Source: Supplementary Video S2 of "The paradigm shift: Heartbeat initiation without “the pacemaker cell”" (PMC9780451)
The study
The authors use computer models of coupled cells to ask how electrical impulses arise in the sinoatrial node, the small piece of heart tissue that paces the heartbeat. Tissue recordings such as this one accompany the model.

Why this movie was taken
It is an example of calcium signalling in a small area of central sinoatrial node in intact mouse tissue. No drug or mutation is mentioned. It is a single greyscale panel; brightness is taken to report calcium (brighter when calcium rises). The indicator, frame interval and scale are not stated, and the usable frames seen carry no printed clock or labels. Individual cells are not outlined.

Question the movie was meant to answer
What calcium signals appear in neighbouring places in the tissue, how large and how widespread are they, and how are they related in time?

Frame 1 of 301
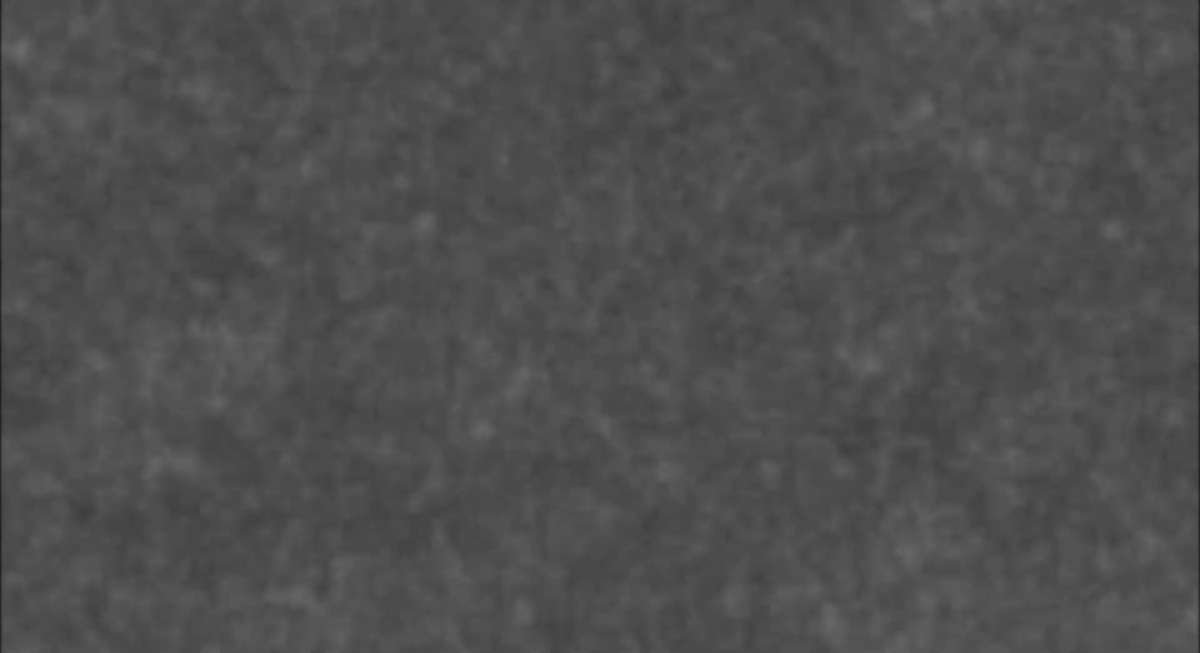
The central sinoatrial node is a meshwork of small pacemaker cells, held among fibroblasts and connective tissue and only sparsely coupled by gap junctions. In isolated pacemaker cells, each beat is built by two linked processes: ryanodine receptors on the sarcoplasmic reticulum release small local puffs of calcium during diastole, and the sodium-calcium exchanger turns that calcium into inward current. Together with the HCN "funny" current and calcium channels, this carries the membrane to threshold; the action potential then triggers a cell-wide calcium transient, and SERCA refills the store. In intact node, earlier work found that neighbouring cells need not behave alike: some fire full transients, at differing rates, while others show only local releases. This recording asks how such signals are distributed among neighbours and whether their timing is related.

At this moment the tissue appears to be at or near resting calcium. The indicator signal is low and almost even, with faint mottling and no cell-shaped region standing out, so no large transient is evident here. The slightly brighter specks could be small local releases, uneven dye loading or noise; one frame cannot separate these. It also cannot tell a pause between beats from cells that stay silent.

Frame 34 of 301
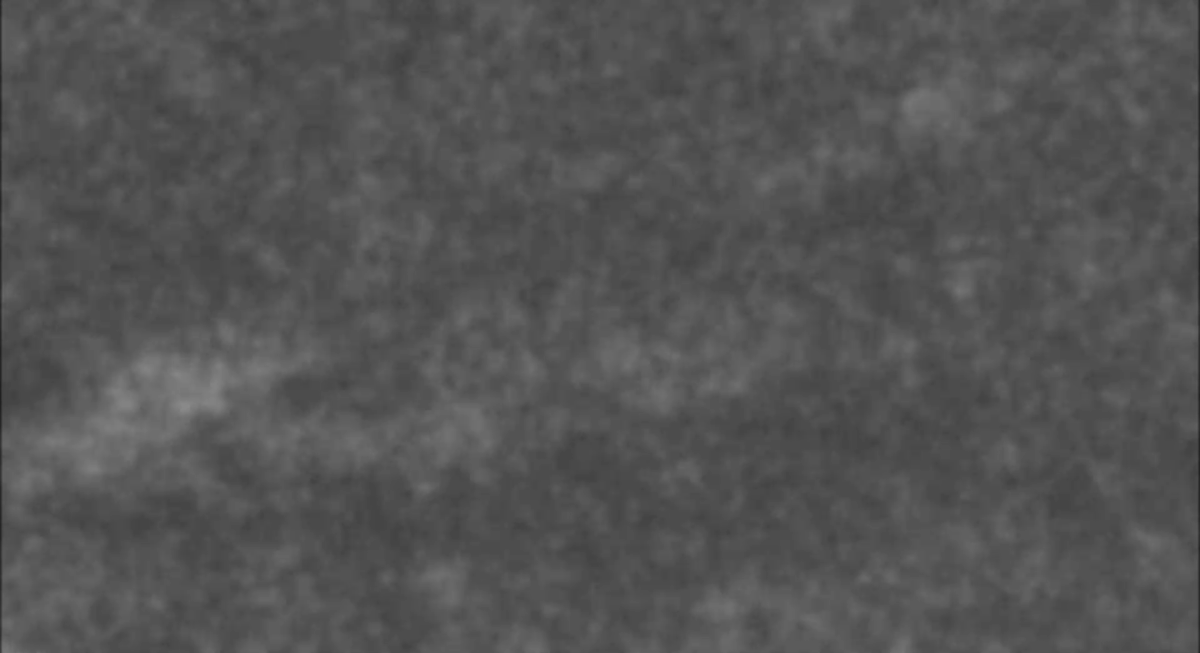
Pacemaker tissue is releasing calcium locally in several places at different times during the quiet phase, and a wider rise is just beginning. A small site cut off by the field's edge, above the left region, flashed and faded on its own, peaking near frame 21. A focus in the lower right brightened early too, spread, then partly dimmed. An elongated, probably cell-shaped region in the centre came on by about frame 15 and lengthened along its axis. The left region followed, starting as two small spots that merged into the brightest streak so far, joined to the centre only by a faint spot that drew out into a thin streak.

Growth from a spot into a streak would fit calcium-induced release, in which ryanodine receptors recruit their neighbours along the reticulum. Recruitment of adjoining cells, or a slow transient in one cell, would look similar.

In the last two frames the lower left region, the long band beneath it and a spindle-shaped cell have all started to rise together from a flat baseline. That is too widespread and simultaneous for spread from one focus, and suggests an arriving electrical event; voltage is not recorded.

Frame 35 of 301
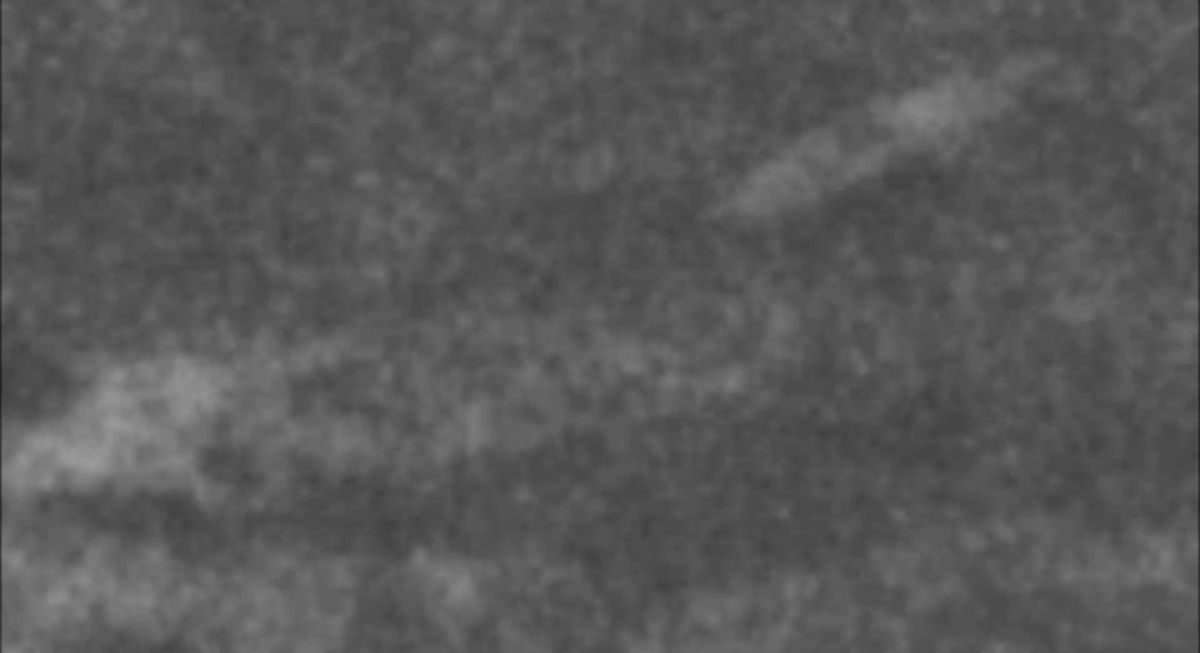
The cells of this patch are now in a shared upstroke, probably an action potential opening calcium channels and triggering release in many cells at once. A spindle-shaped region, probably one pacemaker cell or two end to end, climbs along its whole length and passes half of its eventual signal at about this frame. The left region reaches its own half-level in the same frame or so, and the long band below and an outer patch at the lower right follow within about one frame, although tissue between some of them stays near baseline.

The spindle began with a faint spot at its outer, brightest end one or two frames earlier. Its signal was flat through the quiet phase before that, and it left baseline in the same frame as its distant neighbours. The spot is therefore more likely the foot of the transient than a diastolic release that drove this cell to threshold, though a very brief release cannot be excluded.

Near-coincident rises in separated cells fit electrical coupling or a shared input better than a calcium wave passing from one to the next.

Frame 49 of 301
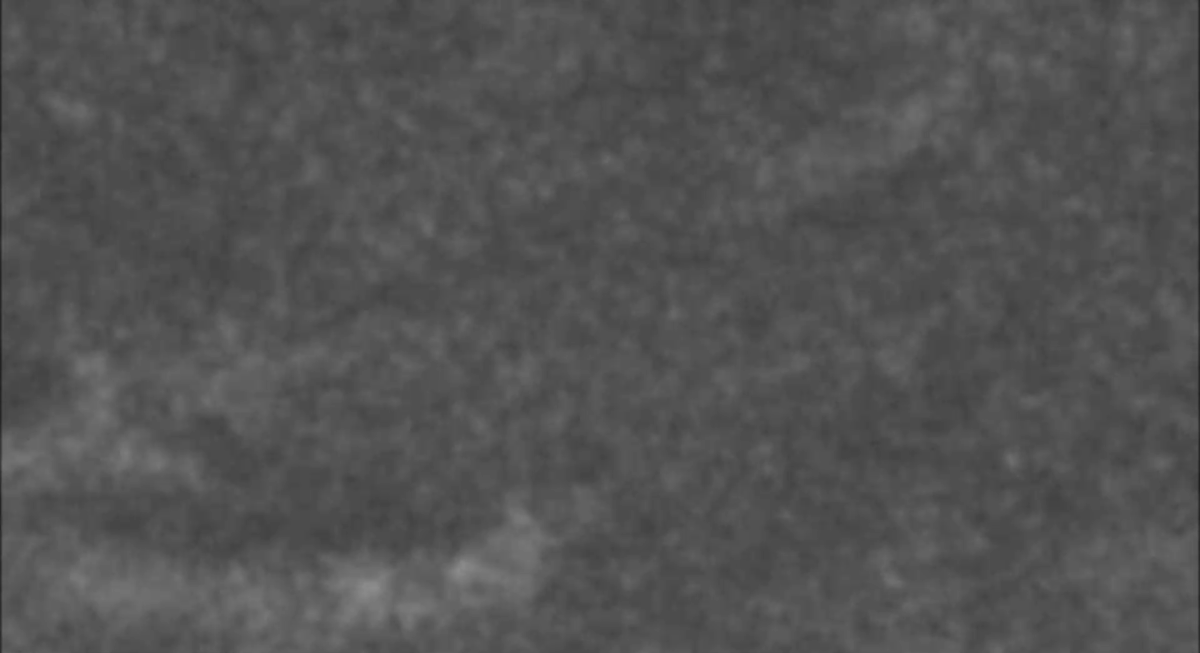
The separate sites have each run through a calcium transient and are now clearing together. The left region and the spindle-shaped cell peaked near frame 38, and the outer lower-right patch soon after. The long band below rose almost with them, along its length and into its upturned far end, and peaked a few frames later.

The beat therefore recruits these cells within about two frames, far more tightly than the scattered local foci that preceded it. Weak coupling or a shared trigger would fit; one cycle cannot exclude chance.

Calcium is probably being removed by SERCA and the sodium-calcium exchanger. The band's far part is now brighter than its near part, beyond a fairly sharp step. Its rise lagged the near part by roughly a frame at most, but its fall lags by about three, so prolonged release or slower removal there is more likely than late activation, perhaps in a second cell. The strip between the band and the left region stayed dark throughout, suggesting silent cells, non-myocyte tissue or poor dye loading.

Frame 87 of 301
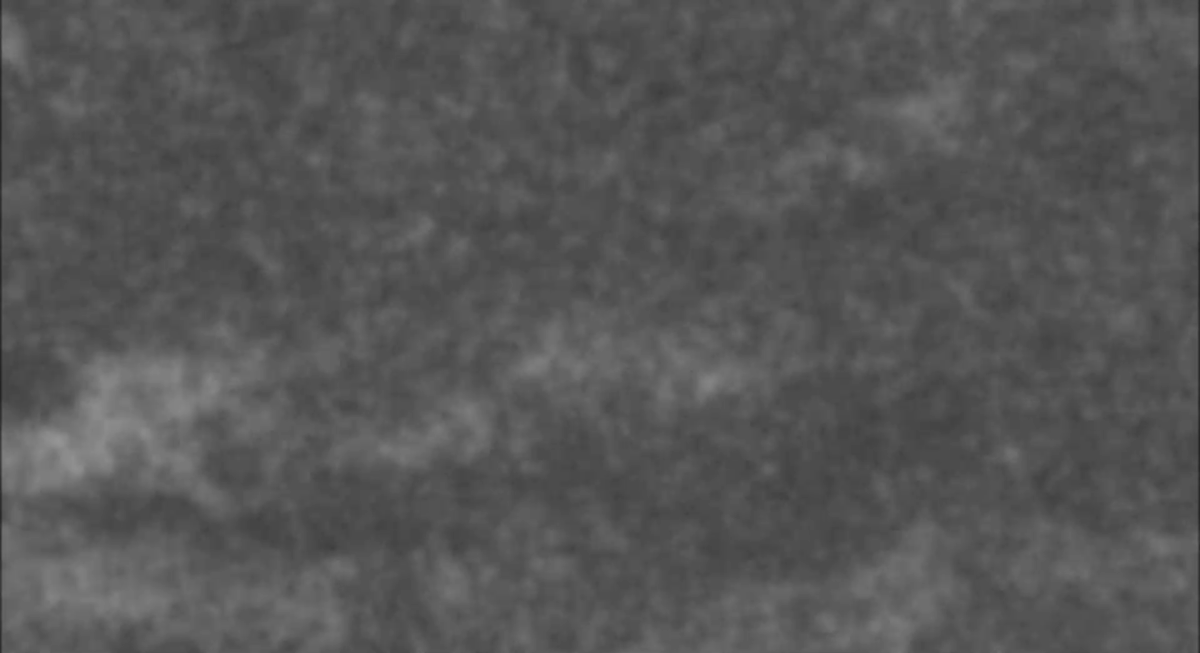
After the tissue cleared almost to its resting level, the same neighbourhoods began a second round of calcium signalling, so the first was not a one-off. Small signals led this round: a faint focus on the inner side of the left region strengthened, then foci appeared in the centre and lower right. The central focus lengthened into a streak while a separate bright spot arose farther left, and a thin streak grew between left and centre. The small site at the field's edge also brightened again.

The early foci are probably diastolic releases through ryanodine receptors, whose calcium could drive sodium-calcium exchange current toward threshold. Without voltage, they could equally be the slow start of transients.

From frame 86 the common upstroke is under way: the left region leads and is brightest, while the band below and the spindle-shaped cell started in the same frame and trail it by about one. This regrouping makes chance less likely and favours weak coupling or a common input. The left focus now led the slow phase, where the lower right had been early before, arguing against one fixed route of spread.

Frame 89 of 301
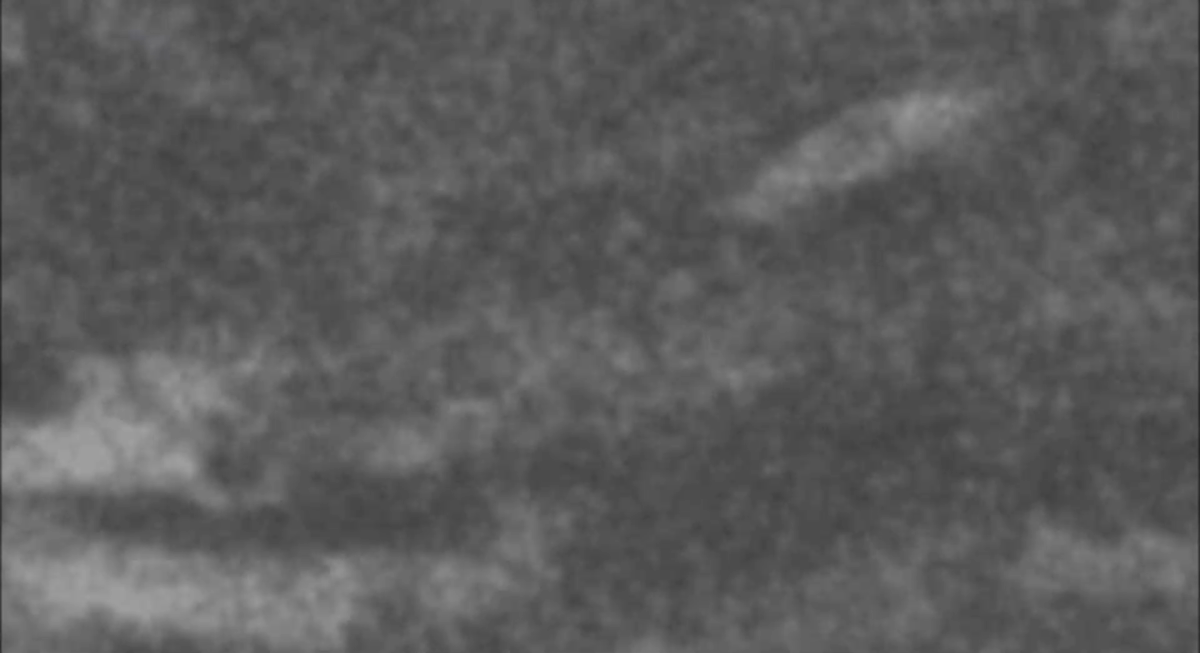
The spindle-shaped cell (or end-to-end pair) has fired again, rising along its length over three or four frames, about 53 frames after its first firing. As before, its outer end showed slightly first, and patches farther along followed before the signal evened out. Its calcium was flat until frame 85, with no diastolic ramp, and it left baseline in the same frame as the band. The early patches therefore look like an uneven start of the transient; nothing visible in this cell announces its beat. Near-simultaneous filling again favours an action potential over a slow internal wave.

The left region intensifies as the long band rises steeply, its far part about a frame behind its near part, while the strip between stays dark. The central streaks stop standing out as the tissue around them rises, but have not lost calcium: they sit at their maximum, only about a third as strong as the left region's, most of it gained before the beat. At the lower right, the inner patch has levelled off after its slow rise as its outer neighbour climbs with the beat. Some sites thus release mainly in diastole, others only with the beat.

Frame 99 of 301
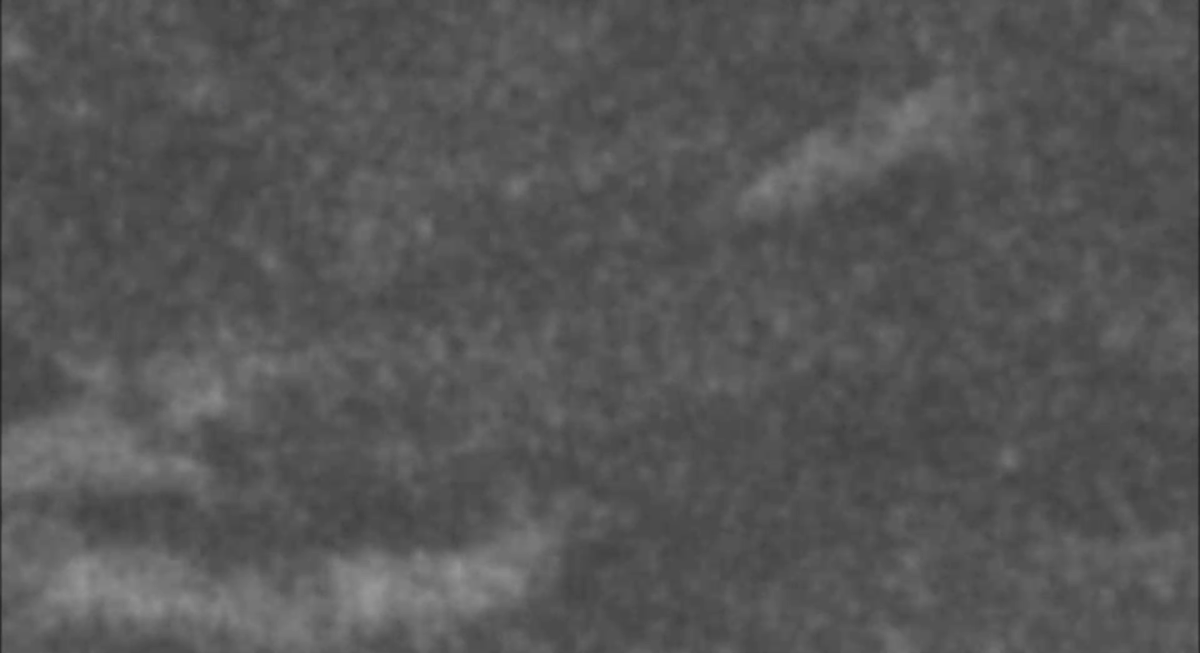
The second round has peaked and the cells are now clearing calcium, probably by SERCA pumping it back into the reticulum and the sodium-calcium exchanger extruding it. The left region and the near part of the long band reached their maximum near frame 91, then faded more gradually; the spindle-shaped cell held its signal along its length before dimming. This fast rise and slower, fairly uniform fall fits action potential-triggered transients, though voltage is not recorded.

Most sites, strong or weak, have lost roughly half of their signal by now, including the lower right and centre, which look fainter only because they never rose far. Similar fractional decay suggests similar removal in most cells.

The band's far part is the exception. It rose about a frame after its near part but has lost only about a third of its signal, as in the first round. Repetition makes a stable local property likely, perhaps a second, end-to-end cell with prolonged release or slower removal. In the left region, the main streak has faded to near the level of a patch above it, so several cells may contribute.

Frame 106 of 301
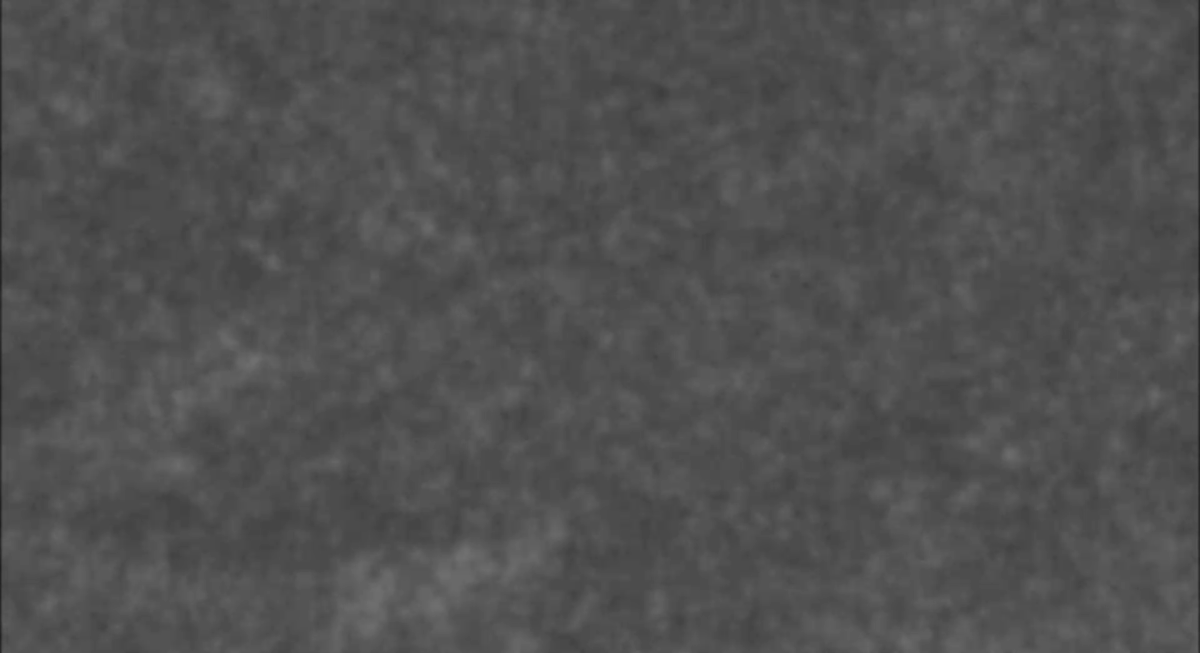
The cells have nearly finished returning to diastolic calcium, and the order of clearing separates neighbours. The spindle-shaped cell and the left region fade along their lengths without a retreating front, as expected if SERCA and the sodium-calcium exchanger work throughout each cell. Both are close to baseline now, with only faint patches left on the left.

The long band does not clear as one unit. Its near part sinks into the background while the far part stays visible, and partway through the decay the signal steps up fairly abruptly between them. This strengthens the idea of a second cell joined end to end, although compression may sharpen that edge. The far part fell to half about four frames after the near part, whereas its rise lagged by only about one. Late activation alone cannot explain that; release lasts longer there, or removal is slower.

No new focus is growing yet. Ryanodine receptors may still be recovering and the stores refilling, but releases too small for this recording could be missed.

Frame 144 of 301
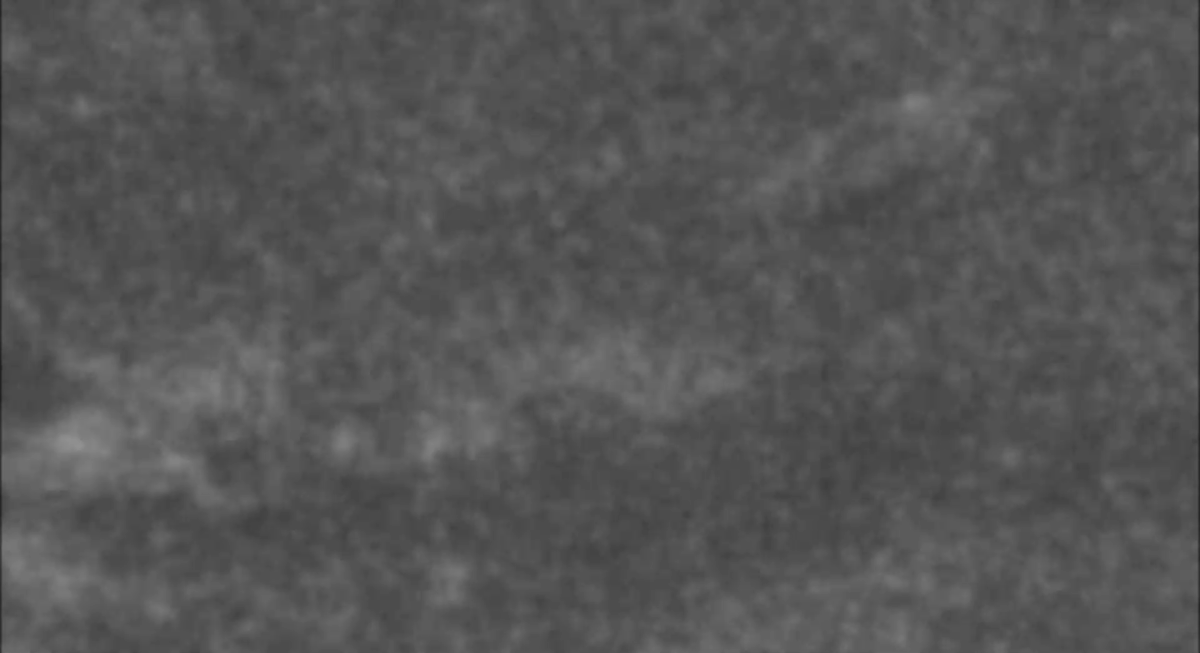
The node has started a third round after a quiet interval of roughly 15 frames, and small signals again lead. A focus in the left region and a fainter one in the centre arose at nearly the same time, about 20 frames before the beat, with weak activity at the lower edge. Both lengthened into streaks over several frames; the lower right and then a spot at the near end of the long band joined before signal spread through much of the neighbourhood. This gradual growth late in the quiet phase strengthens the case for diastolic ryanodine-receptor release recruiting neighbouring sites; a slow transient remains possible.

Now the left signal has extended outward and downward as the lower streak, silent until about frame 143, joins the rise, and the near part of the long band is rising. An elongated signal beyond the centre is the spindle-shaped cell again, 57 frames after its last firing and 53 between the first two, as a pacemaker rhythm would recur.

Separate bright spots between left and centre do not form a continuous front. The leading foci also differ from last time, so the shared period may be steadier than the route of activation.

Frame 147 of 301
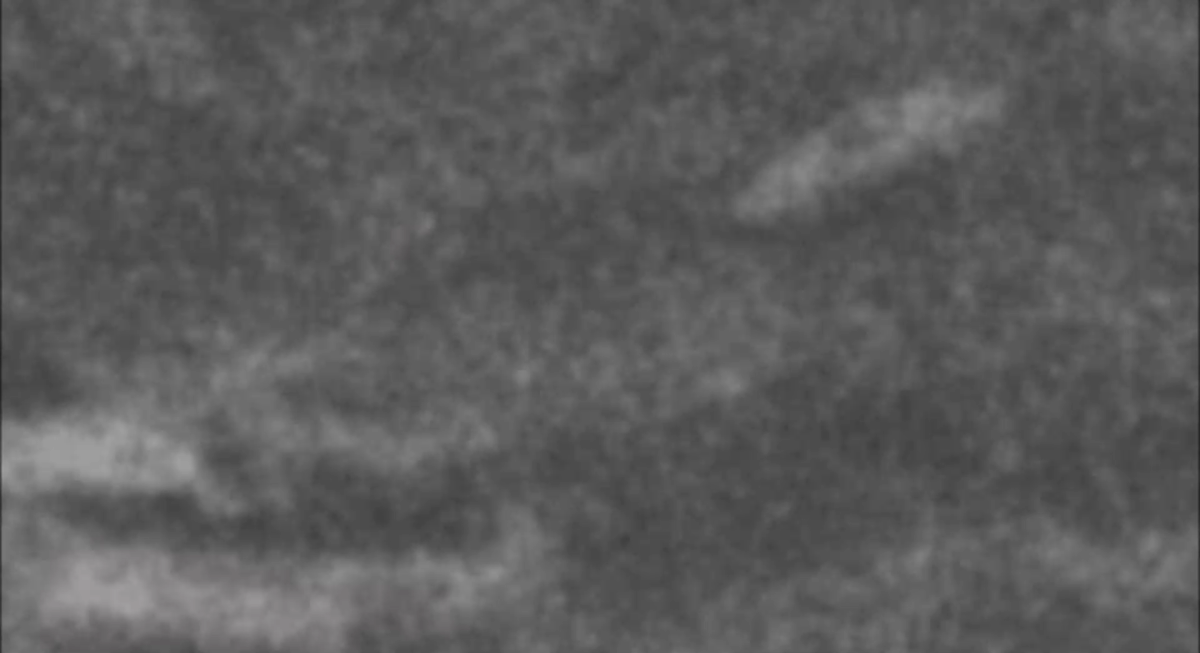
Three neighbouring groups of pacemaker cells are now rising together into full transients. The spindle-shaped cell has followed the same course as in the first two rounds: flat until frame 142, then climbing over three or four frames, the outer end marginally ahead of the inner. This repeatable, cell-long onset fits an action potential; fast regenerative release along the cell remains possible alongside it.

The left region has consolidated into an evenly bright streak with a sharp inner end, probably a cell border where spread stops. In the long band, signal moved from the near end, where a focus had already been active, along the near part within about two frames. The far part followed within about one frame of the near part, so the two are activated almost together. The strip between them is still dark.

The central streak and spots blend into their surroundings without becoming strong transients, but they hold their calcium at its maximum. The centre had gained most of its signal before the beat, and the beat added little. Early release there does not guarantee a large response, even while neighbours fire.

